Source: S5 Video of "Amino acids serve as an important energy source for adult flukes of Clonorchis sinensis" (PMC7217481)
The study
The authors keep adult liver flukes, collected from the bile ducts of experimentally infected rats, in culture solutions with different nutrients. They ask what the worms use for energy, and test the role of gluconeogenesis with MB05032, an inhibitor of the enzyme fructose-1,6-bisphosphatase.

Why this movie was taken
It is one of eight recordings comparing the shape and movement of flukes in four culture solutions, each with or without 20 µM MB05032. This one shows flukes in DMEM without glucose (0 mM) and without the inhibitor, on day 5 of culture. Flukes were kept five per well at 37°C with 5% CO2, and the medium was replaced daily. Whole worms are seen in a single view through a stereoscopic dissecting microscope; no fluorescent marker or stain is described, and the paper does not explain the colours. The matching still images are given as ×32. Frame interval and scale bar are not given.

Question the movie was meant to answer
What do the body shape and movement of adult flukes look like after five days in this medium?

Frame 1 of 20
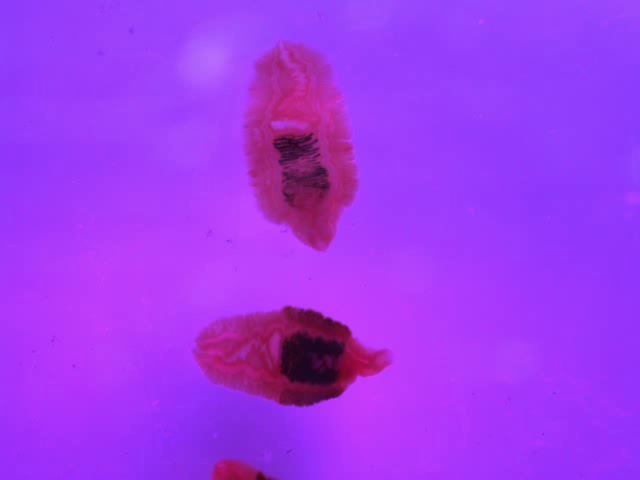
Adult *Clonorchis sinensis* is a flat, hermaphroditic fluke whose body-wall muscle extends, shortens and bends it inside the bile duct. It takes up nutrients through its tegument and paired gut caeca. In other work its adults are described as anaerobic worms that import much glucose, largely through tegument transporters, and supply it to their somatic and reproductive organs [PMC11253919]; stored glycogen is a likely reserve. This culture withholds glucose but leaves the FBPase inhibitor out, so the worms can still use glycogen, amino acids and, in principle, gluconeogenesis; the test is whether that sustains posture and movement on day 5.

Two whole flukes are visible, with part of a third. Both probably have the narrow tip as the head, because the dark egg-filled uterus lies just behind it and the pale body behind the uterus fits the seminal receptacle. The winding pale channels running from there to the rear tip are probably the excretory bladder and gut caeca; the branched testes should lie in this region but cannot be made out. Both worms are short and broad with crimped margins, suggesting longitudinal contraction, although the lower fluke extends a slender, bent forebody. Its uterus is packed and flanked by dark vitellaria, the glands supplying yolk and eggshell material. The upper fluke has sparser uterine loops and no dark vitellaria, which could reflect reproductive depletion or simply individual variation. The intact organs argue against gross breakdown, but one frame cannot show motility.

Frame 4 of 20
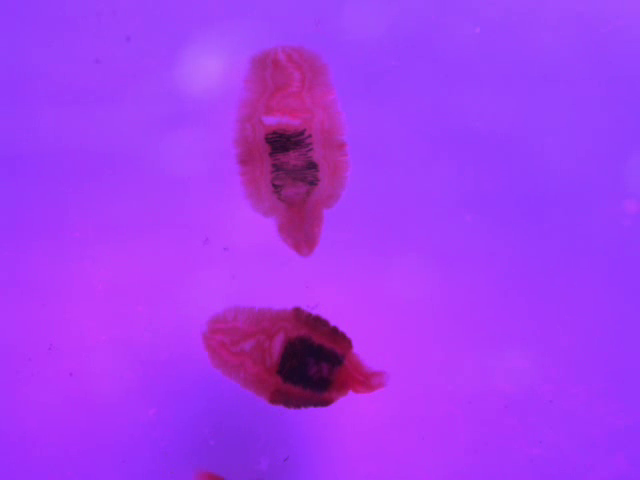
The flukes are actively contracting on day 5: body-wall muscle is reshaping them, rather than the medium simply carrying rigid bodies about. The lower fluke loses about a fifth of its length by bunching the hindbody behind the uterus, then extends almost back to its starting length and ends with its body axis turned. The hindbody shortens by almost a third and the egg-packed uterus by only about a sixth, so roughly two-thirds of the length change lies in the softer hindbody. Longitudinal muscle probably drives the shortening, and circular muscle squeezing the fluid-rich tissue probably drives re-extension.

The upper fluke moves more modestly: its probable forebody shortens, then narrows and pushes out from distinct shoulders while its rear end becomes blunter. The third fluke's exposed tip also changes shape and retracts.

The squat posture is therefore not a fixed contracture. All three worms can still fuel contraction without added glucose, but movement alone cannot distinguish glycogen, amino acids or gluconeogenesis as the source.

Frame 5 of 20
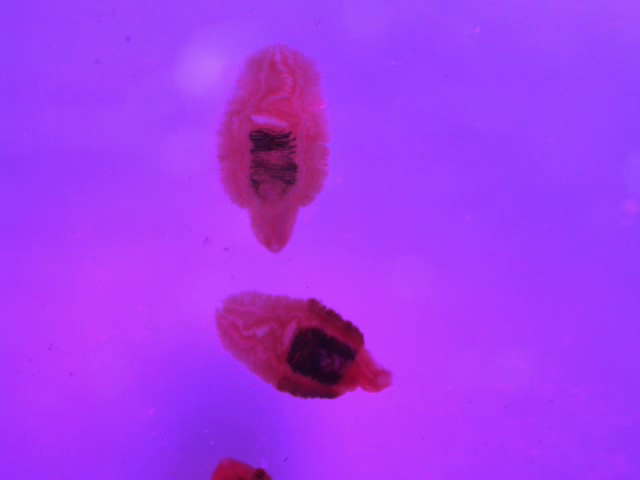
Both whole flukes are now repositioning more than they are changing length. The upper fluke swings its forebody toward its midline and straightens, while its rear margin draws in from blunt to tapered. The lower fluke turns slightly and shifts the other way. Its hindbody stays extended, but the slender forebody shortens a little and its tip rounds into a knob. Asymmetric body-wall contraction probably drives the bending and local muscle the tip change. The rounded tip could be the oral sucker turned toward us, which would support the head assignment.

Debris in the well stays put, and the two worms move in different directions, so uniform drift is unlikely, although local currents could contribute. More of the third fluke comes into view, showing a dark marginal patch that may be vitellaria.

The uterus of each whole worm keeps its packing, and no egg release is visible. Motility persists, but there is no strong hindbody contraction between these two frames.

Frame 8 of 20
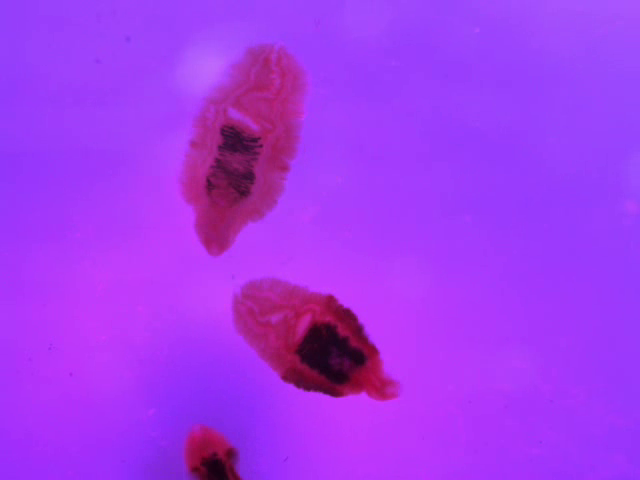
All three flukes are running contraction–extension cycles on their own schedules, so this is muscle activity within each animal, and the well debris beside them stays put. The upper fluke first narrows and lengthens slightly, then shortens as its forebody retracts and swings sideways, and finally pushes the forebody out again. Its rear end barely moves, so the turn probably comes from stronger longitudinal contraction along one flank. The uterine loops narrow and tilt with the body, so they are probably deformed passively by the surrounding tissue.

The lower fluke is nearly still at first, then repeats its hindbody shortening, drawing the rear toward the uterus before re-extending to about its former length. It ends turned, with only a small net shift headward. Recovery from repeated shortening again argues against contracture or exhaustion.

The third fluke extends farther into view, its dark central mass and marginal patches strengthening the reading of egg-filled uterus and vitellaria. The paler reproductive tract of the upper worm is thus not shared by all, yet that worm moves vigorously too.

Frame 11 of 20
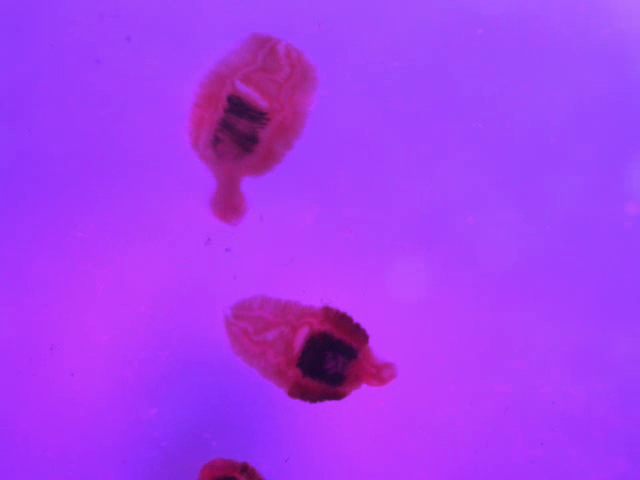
The upper fluke redistributes its soft tissue from one body region to another, showing that its muscle can work region by region. It first pinches its hindbody into a waist while shortening by about a tenth, then releases the waist and broadens into an oval with little further shortening. Finally it draws its forebody into a narrow neck with a bulbous tip while the trunk rounds up and the rear end begins to edge tailward. Circular muscle probably squeezes the neck, displacing tissue fluid toward the tip and trunk, as longitudinal muscle shortens the trunk. The constrictions could belong to one headward wave, but sampling is too sparse to separate that from independent contractions. The uterine loops bunch up with the waist and again with the neck. The specks uncovered as the head draws back already lay there in the opening frames, so they are not eggs released now.

The lower fluke turns back toward its earlier heading and narrows its forebody behind a knob with a pale centre, more consistent with an oral sucker. It shows no strong hindbody shortening. The third fluke withdraws early, then stays mostly out of view. The paler upper worm thus retains fine muscle control on day 5, whatever fuel supports it.

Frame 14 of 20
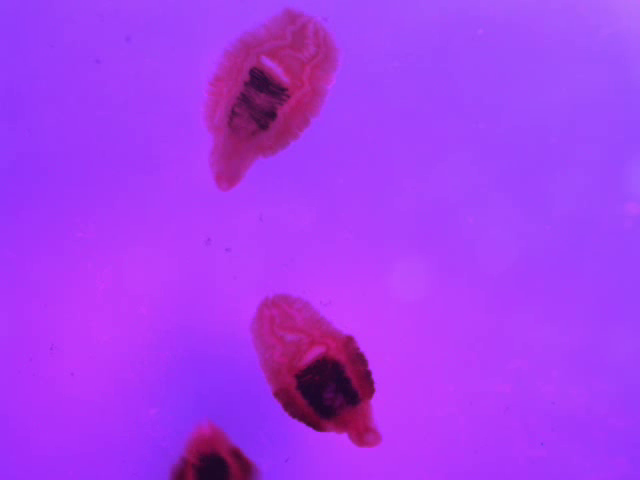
The upper fluke releases its neck constriction, and its forebody refills into a broad cone, so the squeeze was a transient contraction and not lasting damage. Circular muscle probably relaxed there, letting displaced tissue fluid spread back. Its rear end meanwhile advances tailward in every frame, with its total length almost unchanged, and the forebody draws in to a short stump before it narrows and extends again. Because the whole body moves past specks that stay put, this is displacement as well as reshaping; the sucker and tegument contacts that might give it traction are not visible.

The lower fluke mostly works its forebody, stretching and then rounding the tip. It then swings its whole axis abruptly, by about 30 degrees, with uterus and vitellaria turning together and little change in length. Asymmetric muscle action against the well floor is a likely cause. The third fluke pushes out, withdraws and emerges farther, its pale tip ahead of the dark uterus suggesting a head. All three thus alternate pauses and bursts, so brief stillness alone does not signal fuel failure.

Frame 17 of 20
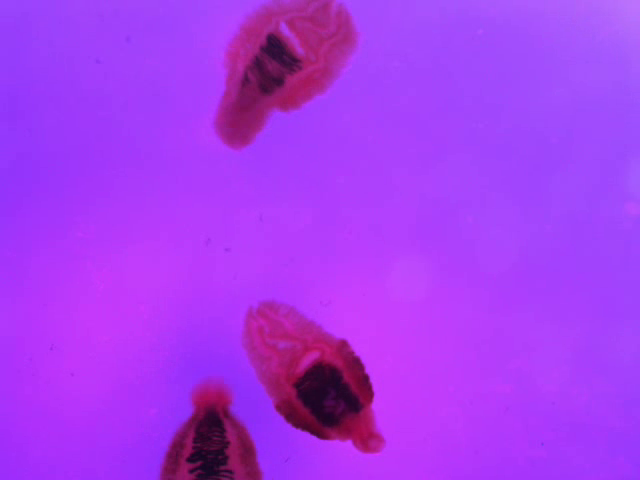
The third fluke elongates headward: its forebody first draws back into a blunt dome, then pushes out as a rounded knob on a narrow neck. As its shoulders narrow, the broad uterine loops become a long, narrow stack, so the organ is probably reshaped as circular muscle squeezes the trunk and tissue fluid drives the head forward. More of the worm has also come into view, which accounts for part of the apparent lengthening. The emerging knob strengthens the head assignment, and the uterus is clearly well filled with eggs.

The upper fluke backs tailward past stationary debris in two steps, with a brief partial return headward between them, so its displacement is not a steady drift in one direction. Its forebody retracts to a stub during the return, then re-extends as a broad, blunt club, probably because the circular muscle there is less constricted than before. Its rear ends out of view, so its full length cannot be judged.

The lower fluke makes one mild contraction, shortening by almost a tenth, mostly in its hindbody and uterine region, and then re-extends slightly beyond its starting length with a tapered rear. Vigorous cycles therefore continue in the upper and third worms while the lower is quieter but still cycling, with no shared decline evident.

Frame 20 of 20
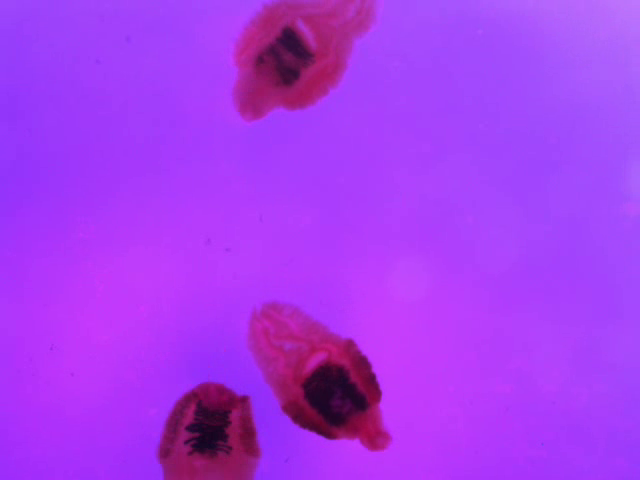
The third fluke hauls its body headward through a strong cycle of squeezing and shortening. Its knob-like head first draws back between broad shoulders. A deep waist then pinches the trunk across the uterus, compressing the egg-filled loops into a thin column while the forebody pushes out. Finally the waist relaxes and the worm shortens into a wide dome. The tip ends near where it began, yet the whole uterus and pale tissue behind it are now exposed, so the rear has caught up with the head. Circular muscle probably made the waist and longitudinal muscle the shortening. The constriction lies farther back than the earlier neck, which could mean a tailward wave, but separate contractions are equally possible. Dark vitellaria now clearly flank its uterus.

The upper fluke keeps backing away as its forebody shrinks to a stub; the lower one barely changes. After five days without added glucose, these flukes still contract forcefully and recover their shape, although this recording cannot identify the fuel.

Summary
Adult flukes have no skeleton. Circular and longitudinal body-wall muscle probably reshape them by squeezing fluid-rich tissue, with the reproductive organs probably deforming passively. After five days without added glucose, all three flukes in view are still moving under their own muscle power, each on its own schedule. Times are frame numbers, because no interval is given.

From frames 1 to 8, the lower fluke twice shortens by about a fifth or less and re-extends, mainly in its hindbody, while the upper fluke bends and extends its forebody. The upper fluke then pinches a waist in its hindbody at frame 9 and a narrow neck behind a bulbous tip at frame 11; by frame 12 the neck has relaxed. The lower fluke swings its whole axis about 30 degrees at frame 14, makes one milder contraction at frame 15 and is quieter afterwards. From about frame 11 the upper fluke backs tailward past stationary debris, with one partial return at frame 16, and ends partly out of view. From frame 14 the third fluke advances into view, pinching a deep waist and then shortening into a dome. Movement continues to the end, with one worm quieter but no shared decline.

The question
The movie answers this partly. These flukes are flat and leaf-like to oval, often squat with crimped margins and a narrow, mobile forebody, and their bodies and visible organs look intact. They alternate pauses with strong shortening, extension, bending and displacement. Frames 1 and 5 show the range of ordinary postures, frames 11 and 14 a reversible constriction and reorientation, and frame 20 displacement of two worms.

Only three of the worms appear: the third is never wholly in view and the upper leaves it in part from frame 15. No frame interval or scale bar allows rates or sizes. The companion recordings help a little. High-glucose flukes also have ruffled margins and keep moving, but stretch to about three times as long as wide, against little more than twice here. Flukes in this glucose-free medium with MB05032 look folded, curled and distorted, so the worms here are far closer to the glucose-fed ones. With so few worms and no day 0, the movie cannot show whether the squatter shape is an effect of the medium, or which fuel supports movement.

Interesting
1. The upper fluke has sparse uterine loops and no dark vitellaria, unlike the other two, yet moves vigorously. Flukes with little or no dark vitellaria also appear in the high- and low-glucose companion recordings, so individual variation or culture in general is a likelier cause than glucose lack; I am confident of the difference, not the cause. Daily egg counts and imaging of individually housed worms from day 0, with and without glucose, would test it.

2. The upper fluke moves tailward while the third moves headward. Flukes may be able to reverse their crawling, although currents could help; the upper worm's brief return headward past fixed debris makes me moderately sure the movement is active. Side-view, high-speed imaging of sucker and tegument contacts, with killed worms as a drift control, would test it.

3. Tight constrictions form at the neck and hindbody in one worm and across the uterus in another, then relax. A high-glucose fluke makes a similar waist, so they are probably normal movement. They could be travelling muscle waves or independent local contractions; I am sure they are reversible, unsure of their pattern. Width kymographs from faster recordings, with and without serotonin or other neuromuscular drugs, could separate these.

